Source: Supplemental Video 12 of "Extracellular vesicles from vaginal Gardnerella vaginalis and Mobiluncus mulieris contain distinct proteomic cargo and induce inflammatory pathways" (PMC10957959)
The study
The authors isolate extracellular vesicles from cultures of three vaginal bacteria (Lactobacillus crispatus, Gardnerella vaginalis, Mobiluncus mulieris), profile their proteins, and test how human cervical and vaginal epithelial cells and immune cells interact with and respond to them.

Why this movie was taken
It is the control for the live-imaging set in vaginal epithelial cells (VK2/E6E7 line). Instead of bacterial vesicles, the cells received a control preparation from NYC culture medium. Green: live cells stained with Abcam Cytopainter. Red: the preparation, labelled with rhodamine B isothiocyanate. Zeiss 880 confocal, single panel, 1024 x 1024 pixels. Caption: 30 min to 1 h of exposure. Methods: one image per minute for 30 min at 5 locations per sample, played at 6 frames per second. The file has 46 frames, so the exact interval, and whether all frames show one field, are uncertain. No clock or scale bar is visible in the first and last frames.

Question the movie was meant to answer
Where, if anywhere, does red signal appear relative to the green cells during this period, and do the cells change?

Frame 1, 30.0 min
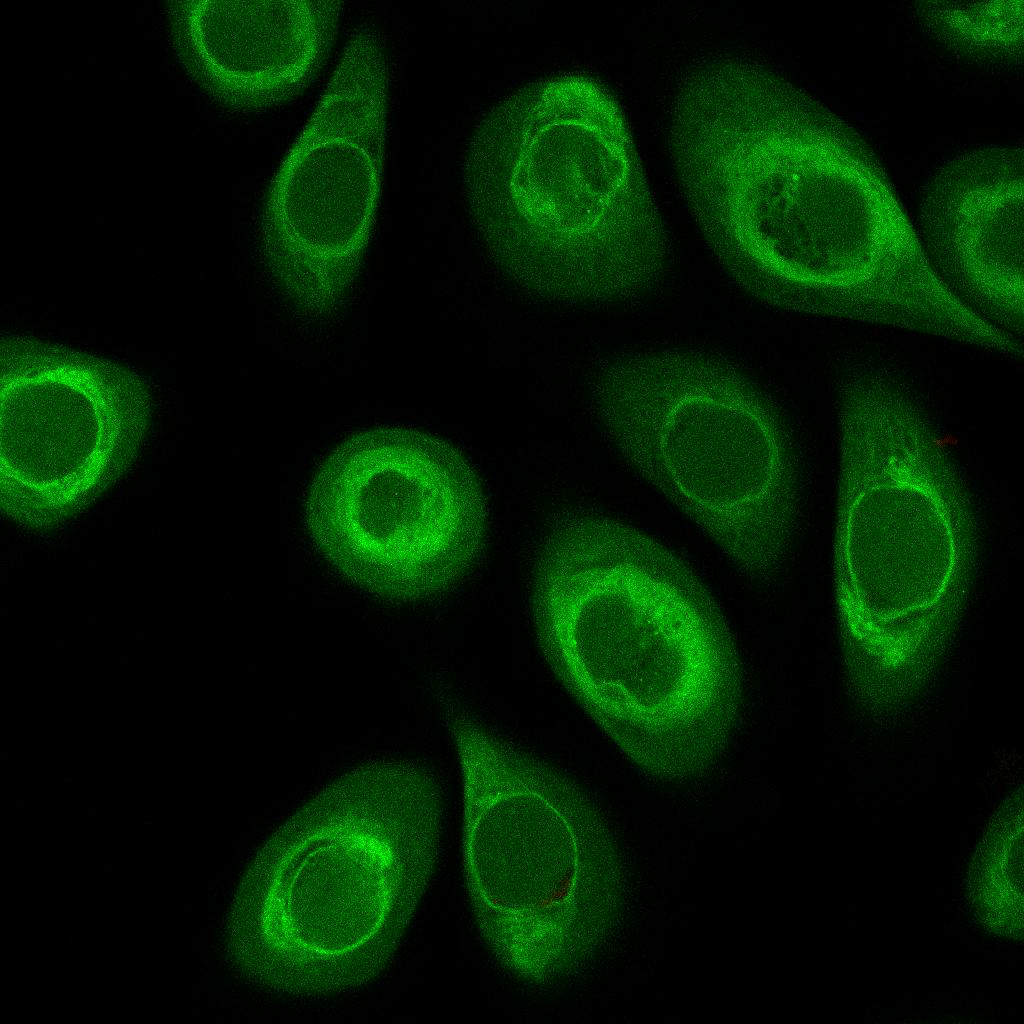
These VK2/E6E7 cells are vaginal keratinocytes immortalised with HPV E6 and E7. In the vagina, such cells form a stratified barrier that meets bacteria and their products, and epithelial cells can take up bacterial vesicles by endocytosis and macropinocytosis, as shown for Helicobacter vesicles (PMC6036113). Here they receive only the medium preparation. Because rhodamine B isothiocyanate couples to amines, leftover dye or labelled medium proteins and aggregates could mimic vesicle uptake; unbound dye and aggregates do so with other vesicle dyes (PMC13145352). This control tests how much signal arises without bacterial vesicles.

At the start the cells look alive and intact. They sit sparsely, mostly as separate ovals and tapered spindles rather than a closed sheet, so much of their surface is exposed to the medium. Cytopainter fills the cytoplasm and concentrates at the nuclear rim and in perinuclear folds, probably endoplasmic reticulum and perhaps Golgi, while nuclear interiors stay dimmer. Smooth outlines and no obvious blebbing argue against acute damage.

Little rhodamine is associated with the cells. A faint cluster lies at the margin of the right-hand spindle cell. The lower cell carries an elongated cluster along its nuclear rim, with a smaller speck farther round the same rim. This material may be internalised, or may be labelled aggregate on the surface above or below the nucleus; a single optical section cannot decide.

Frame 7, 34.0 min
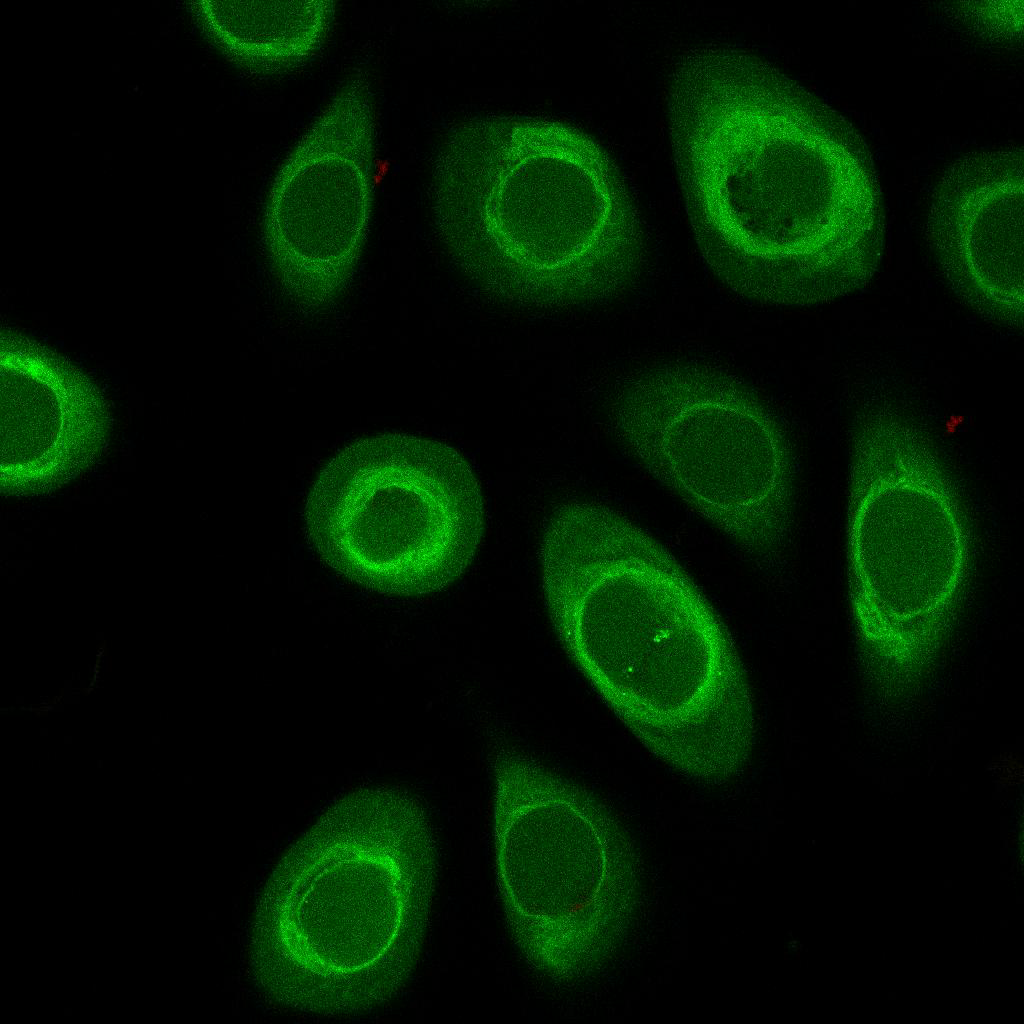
The keratinocytes are still motile under the control preparation. The large upper-right cell withdraws its long tail. Its nucleus stays in place while the tail is stretched out, and moves away only once the tip comes free at about 32 min; the tail then shrinks to a stub and is absorbed into a rounded edge. This looks like rear release during migration, with stored tension pulling the body forward, probably through adhesion disassembly and actomyosin contraction, though neither is labelled. Neighbours shift in different directions, which argues against stage drift alone. The retracting cell keeps dark, vacuole-like pockets beside its nucleus, but shows no blebbing.

A rhodamine cluster stays just outside the right-hand spindle cell and another emerges beside the upper-left spindle, both probably aggregates on the substrate or cell edge. In the lower cell, the elongated cluster shrinks to a compact speck and the second speck on the rim fades, but the remaining speck travels with that cell, favouring attachment or uptake without distinguishing them.

Bright Cytopainter dots sharpen over the central nucleus from about 31 min, possibly membrane infoldings or overlying cytoplasm. Spread cells lose about 13–17% of their outlined area together in the first 2 min while the round cell loses 5%, so the section probably rose slightly; that could contribute to the dots and the rhodamine changes.

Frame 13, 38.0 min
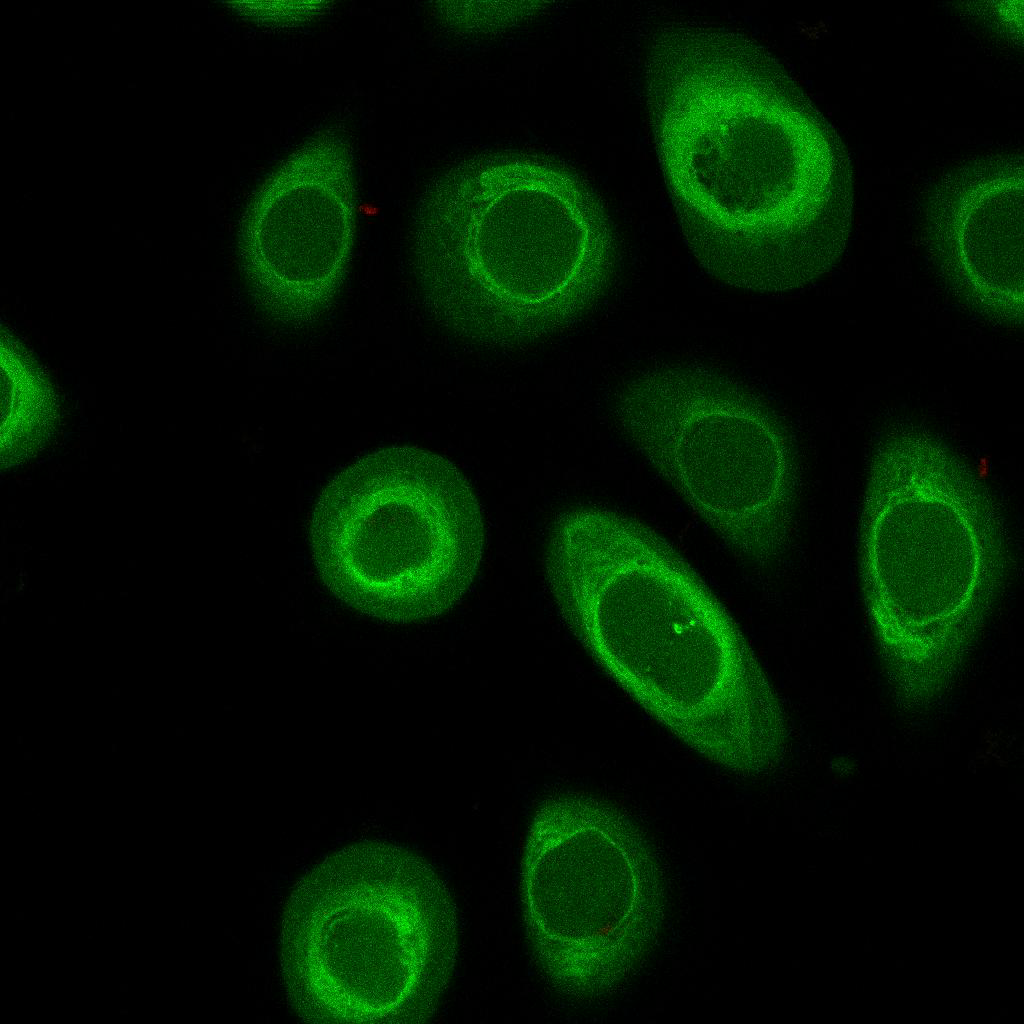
The keratinocytes keep migrating and reshaping, with no sign that the control preparation is harming them. The lower cell draws in its tapered tail and rounds up as its nucleus moves away from the former tip, a second case of rear release, while the central cell lengthens and narrows. In the upper-right cell, the nucleus and surrounding membranes advance ahead of the trailing edge, leaving a smooth, organelle-poor lobe. Cytoskeletal forces on the nucleus probably drive this.

Both rhodamine clusters shift relative to nearby cells and remain at their neighbouring cells' margins, the right-hand one now touching its cell. This weakens my earlier suggestion of fixed substrate debris: they may be carried on thin, poorly stained cell edges, though loose aggregates could also be pushed. The speck in the lower cell holds its place on the nuclear rim as the nucleus moves, still consistent with surface attachment or uptake. A much fainter trace, near the detection limit, lies beside the round cell's nucleus. No broader uptake appears.

The central cell's brightest nuclear dots persist and move with the nucleus, making a momentary focus artefact less likely.

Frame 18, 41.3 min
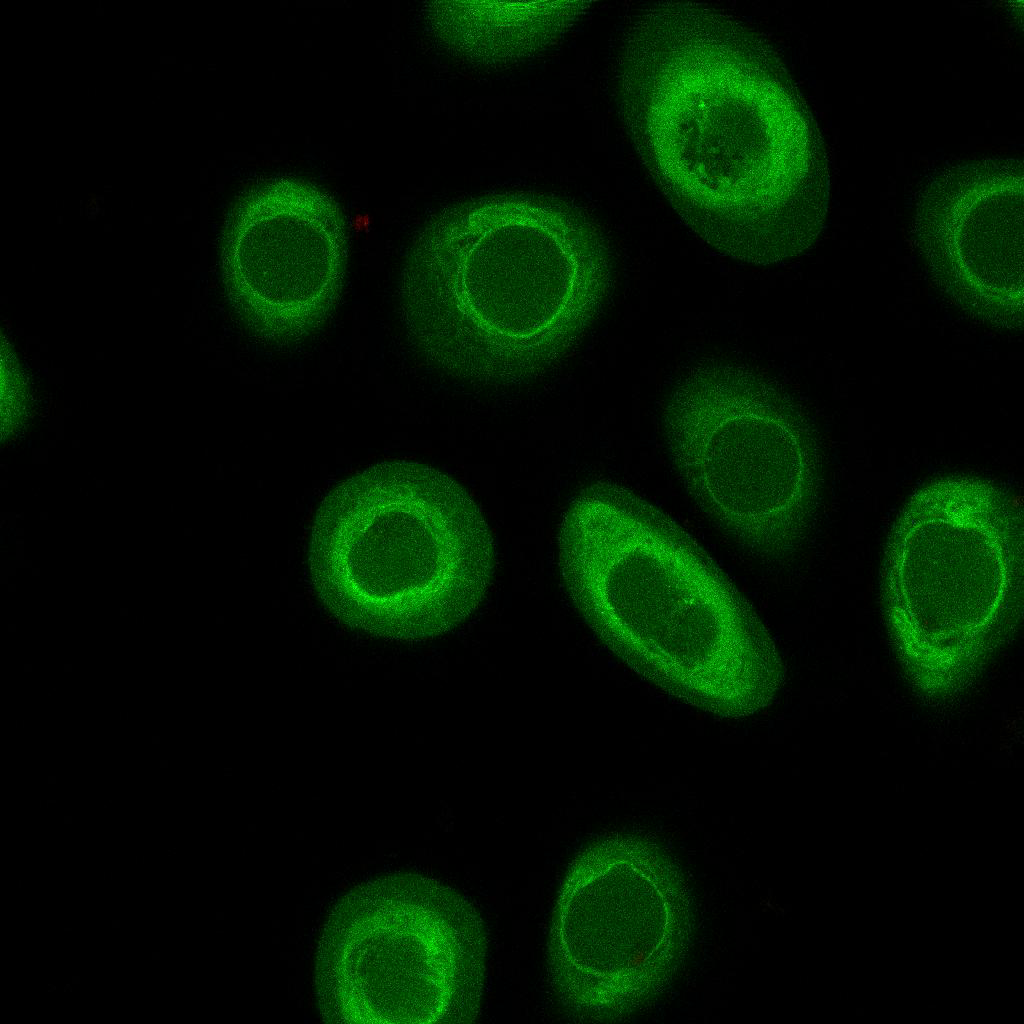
Several keratinocytes are pulling in their tapered ends and becoming more compact, extending the rear-release behaviour already seen. The upper-left spindle loses its pointed tip by about 39 min and becomes oval. The faint cell above the central one draws in its tail as its nucleus moves away from it, and the right-hand spindle shortens. Actomyosin contraction with loss of adhesion probably drives this. A small focus rise could exaggerate tail loss, but the left round cell broadens slightly, so a uniform shift does not explain everything.

The central cell now shortens, reversing its earlier lengthening. Its nuclear profile shrinks by about a third, its rim blurs and the dots fade, probably because the nucleus has tilted or moved relative to the section. In the right-hand cell, the nuclear envelope indents beside dense perinuclear membranes.

The right-hand rhodamine cluster dims early in the interval to a faint trace that stays on its cell's margin and moves with the cell toward the field edge. It has more likely left the section than been taken up, since nothing appears deeper in that cell. The upper-left cluster stays outside its cell, moving less than the nucleus, which suggests loose association. The lower cell's speck still travels with its nucleus.

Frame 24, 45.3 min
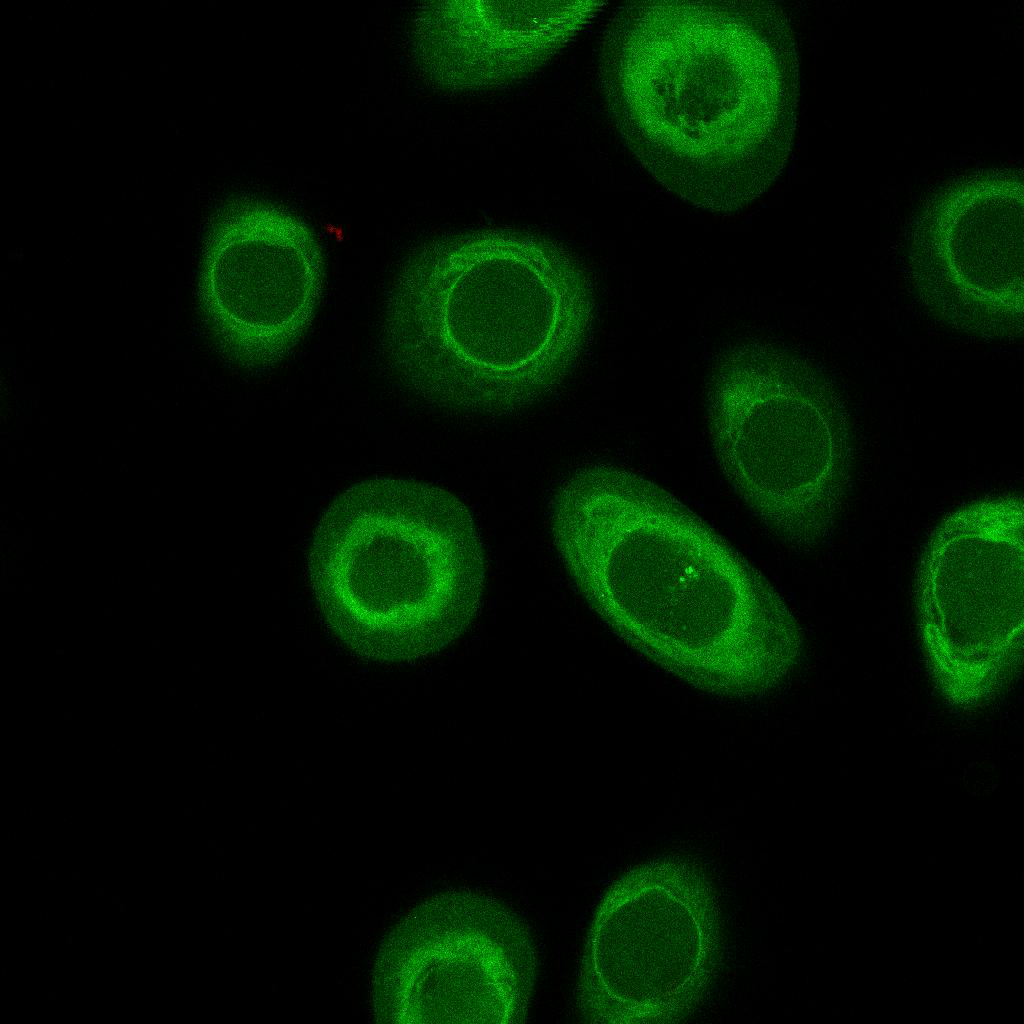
The keratinocytes keep migrating individually and show no sign of injury. The upper-right cell travels fastest of those that can be followed, its nucleus moving away from the organelle-poor lobe. It looks rounder, but part of it has left the field, so true rounding cannot be judged. It nears the cell at the top edge, which is moving into view, but a lasting contact is not yet visible. Divergent paths in the other cells, including the faint and lower cells, again argue for active motility over drift alone.

The faint cell gathers brighter membranes on one side of its nucleus, probably endoplasmic reticulum or Golgi repositioning, though a focus change could contribute. In the central cell, the nucleus broadens again and its bright dots return. This supports the earlier reading that the nucleus had shifted relative to the section, and suggests the dots are a persistent feature.

The rhodamine cluster beside the upper-left cell dims, then brightens, but stays outside and follows the cell's lateral movement closely. That favours tethering to a thin edge more than my earlier "loose association". The lower cell's speck stays clear until about 43 min, then falls to less than half its brightness in two steps, keeping its place on the nuclear rim throughout. It has dimmed rather than been cleared, perhaps by shifting out of the section, and no new uptake appears.

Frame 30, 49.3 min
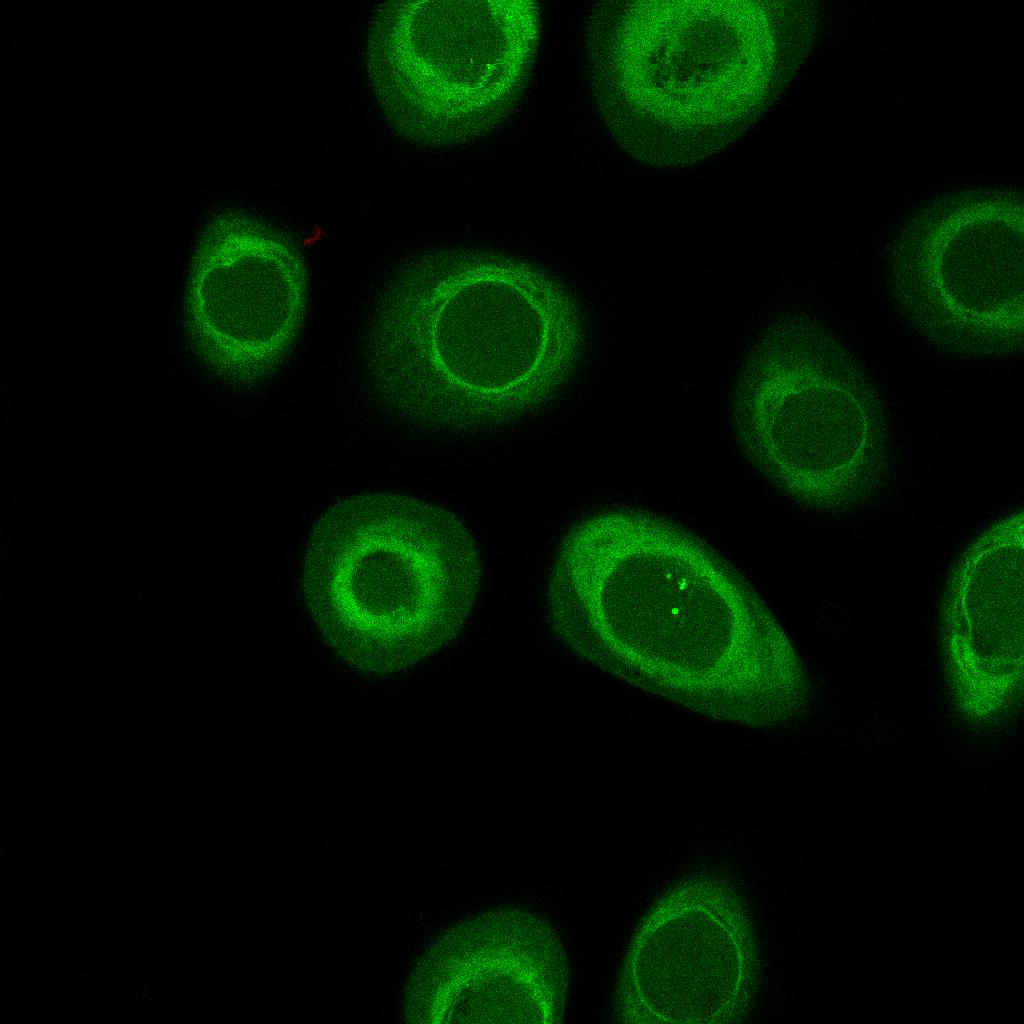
The keratinocytes continue to crawl apart, and their internal membranes keep rearranging without signs of injury. The faint cell moves away from the central cell as its lower tail retracts first and then rounds off, while its opposite end tapers. Its nucleus ends up nearer the withdrawn end, probably because the front extends faster than the nucleus follows. The central cell broadens and exposes a smooth, organelle-poor margin at one end and along its flank, possibly a new lamella. In the upper-left cell, a shallow notch forms in the previously smooth nuclear envelope from about 48 min.

In the central cell, one bright dot leaves the cluster over the nucleus and moves away from the others, then holds its distance. This weakens my nuclear-infolding reading; mobile vesicles or membrane aggregates above or below the nucleus now seem more likely, though intranuclear bodies are not excluded.

The top-edge and upper-right cells separate, so their approach produced no lasting contact. The rhodamine cluster dims briefly, returns and now abuts the upper-left cell's margin, consistent with tethering. A weak trace remains at the same place on the lower cell's nuclear rim; no other intracellular rhodamine is convincing.

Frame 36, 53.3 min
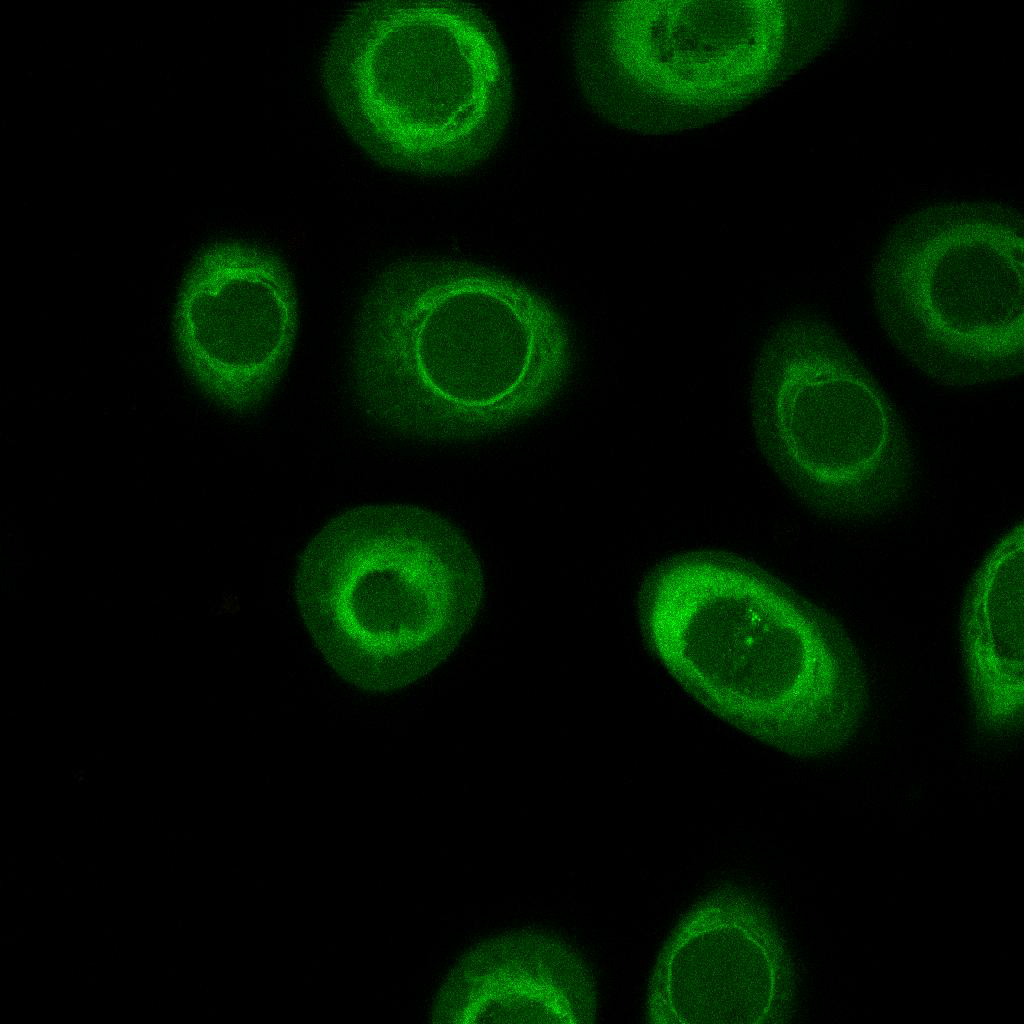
The central keratinocyte is now travelling quickly, its rear advancing about half again as far as its front, so the cell shortens by a tenth, also narrows slightly, and its outlined area shrinks by about 14%. Dense membranes gather behind the nucleus while a smooth, organelle-poor zone widens ahead of it, consistent with a broad lamella in front and contraction behind. The organelle-poor margin on its trailing flank narrows, so I was probably wrong to suggest that margin was a new lamella. The upper-right cell, partly out of the field, lengthens in a new direction, away from the top-edge cell.

The central nuclear outline becomes smaller and less regular, probably from deformation or tilting during this movement. The separated bright dot stops moving away, briefly comes close to the cluster at about 52 min, and otherwise travels with it and the nucleus, weakening my mobile-vesicle reading and making infoldings or intranuclear bodies plausible again.

In the upper-left cell, the notch in the nuclear envelope deepens beside perinuclear membranes. In other epithelial cells such folds follow cell rounding and can reverse (PMC13650492). The rhodamine cluster beside this cell dims sharply at about 52 min to a barely detectable trace still outside it, so it has more likely left the section than been taken up. No cell shows blebbing or new rhodamine.

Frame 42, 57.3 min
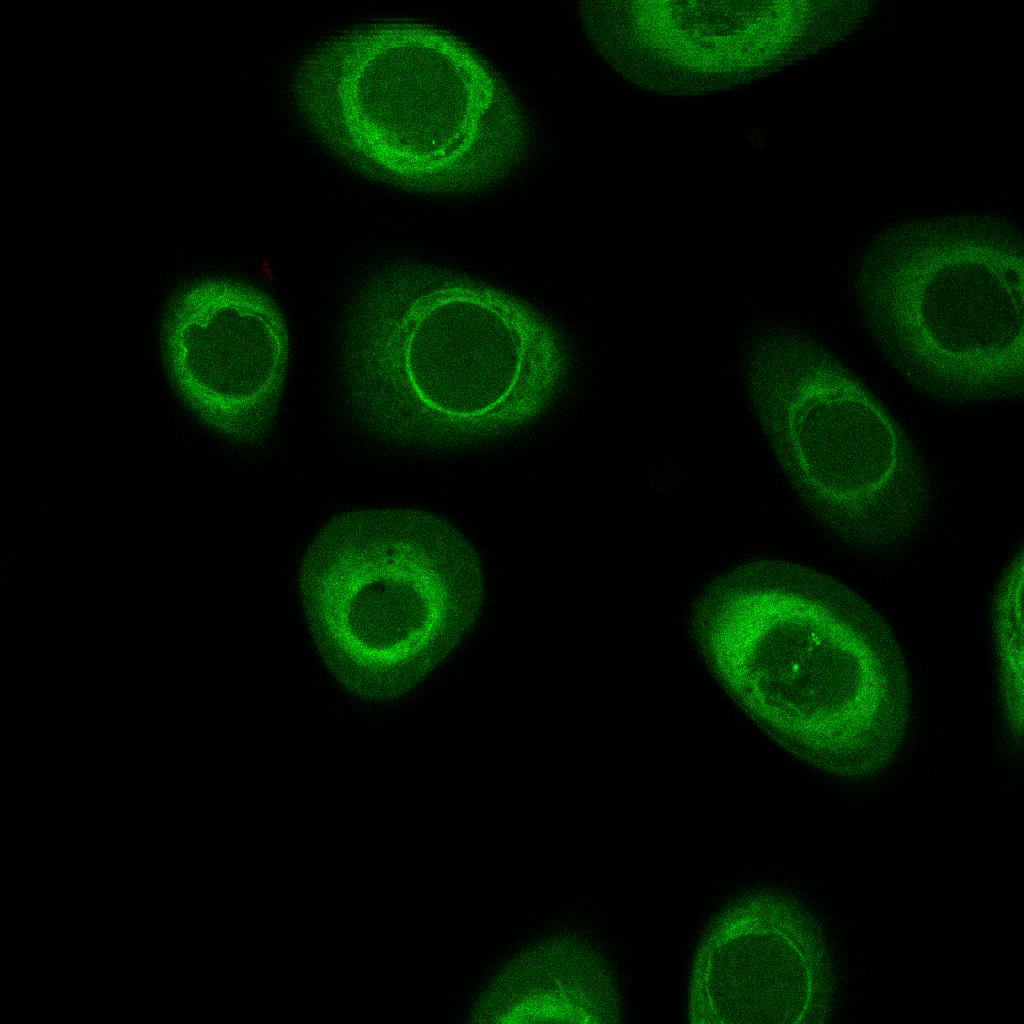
The keratinocytes continue to migrate and repolarise without visible injury. The top-left cell changes steadily from round to an oblique oval, probably by extending along a new axis, while the faint cell lengthens as its nucleus moves away from a tapering rear. In the central cell, the nucleus and dense membranes advance slightly faster than the rear margin, so an organelle-poor rim now separates them from the rear and continues along the outer flank. This rim is therefore not a reliable sign of a leading lamella, as I suggested earlier. The central cell's dots do not change together: the cluster is weakest near 54.7 min and then recovers, while the solitary dot stays faint until it brightens again at 57.3 min. They probably lie at different depths and pass through the section at different times.

The upper-left cell's nuclear envelope becomes more lobed, consistent with cytoskeletal forces folding it during movement or with slack membrane folding passively.

The rhodamine cluster brightens again just outside that cell from about 56.7 min, with a gap from its margin. A faint trace at nearly the same place links it to the earlier cluster, so that cluster had probably dropped out of the section rather than detached. The gap makes tethering less certain. No convincing intracellular rhodamine appears.

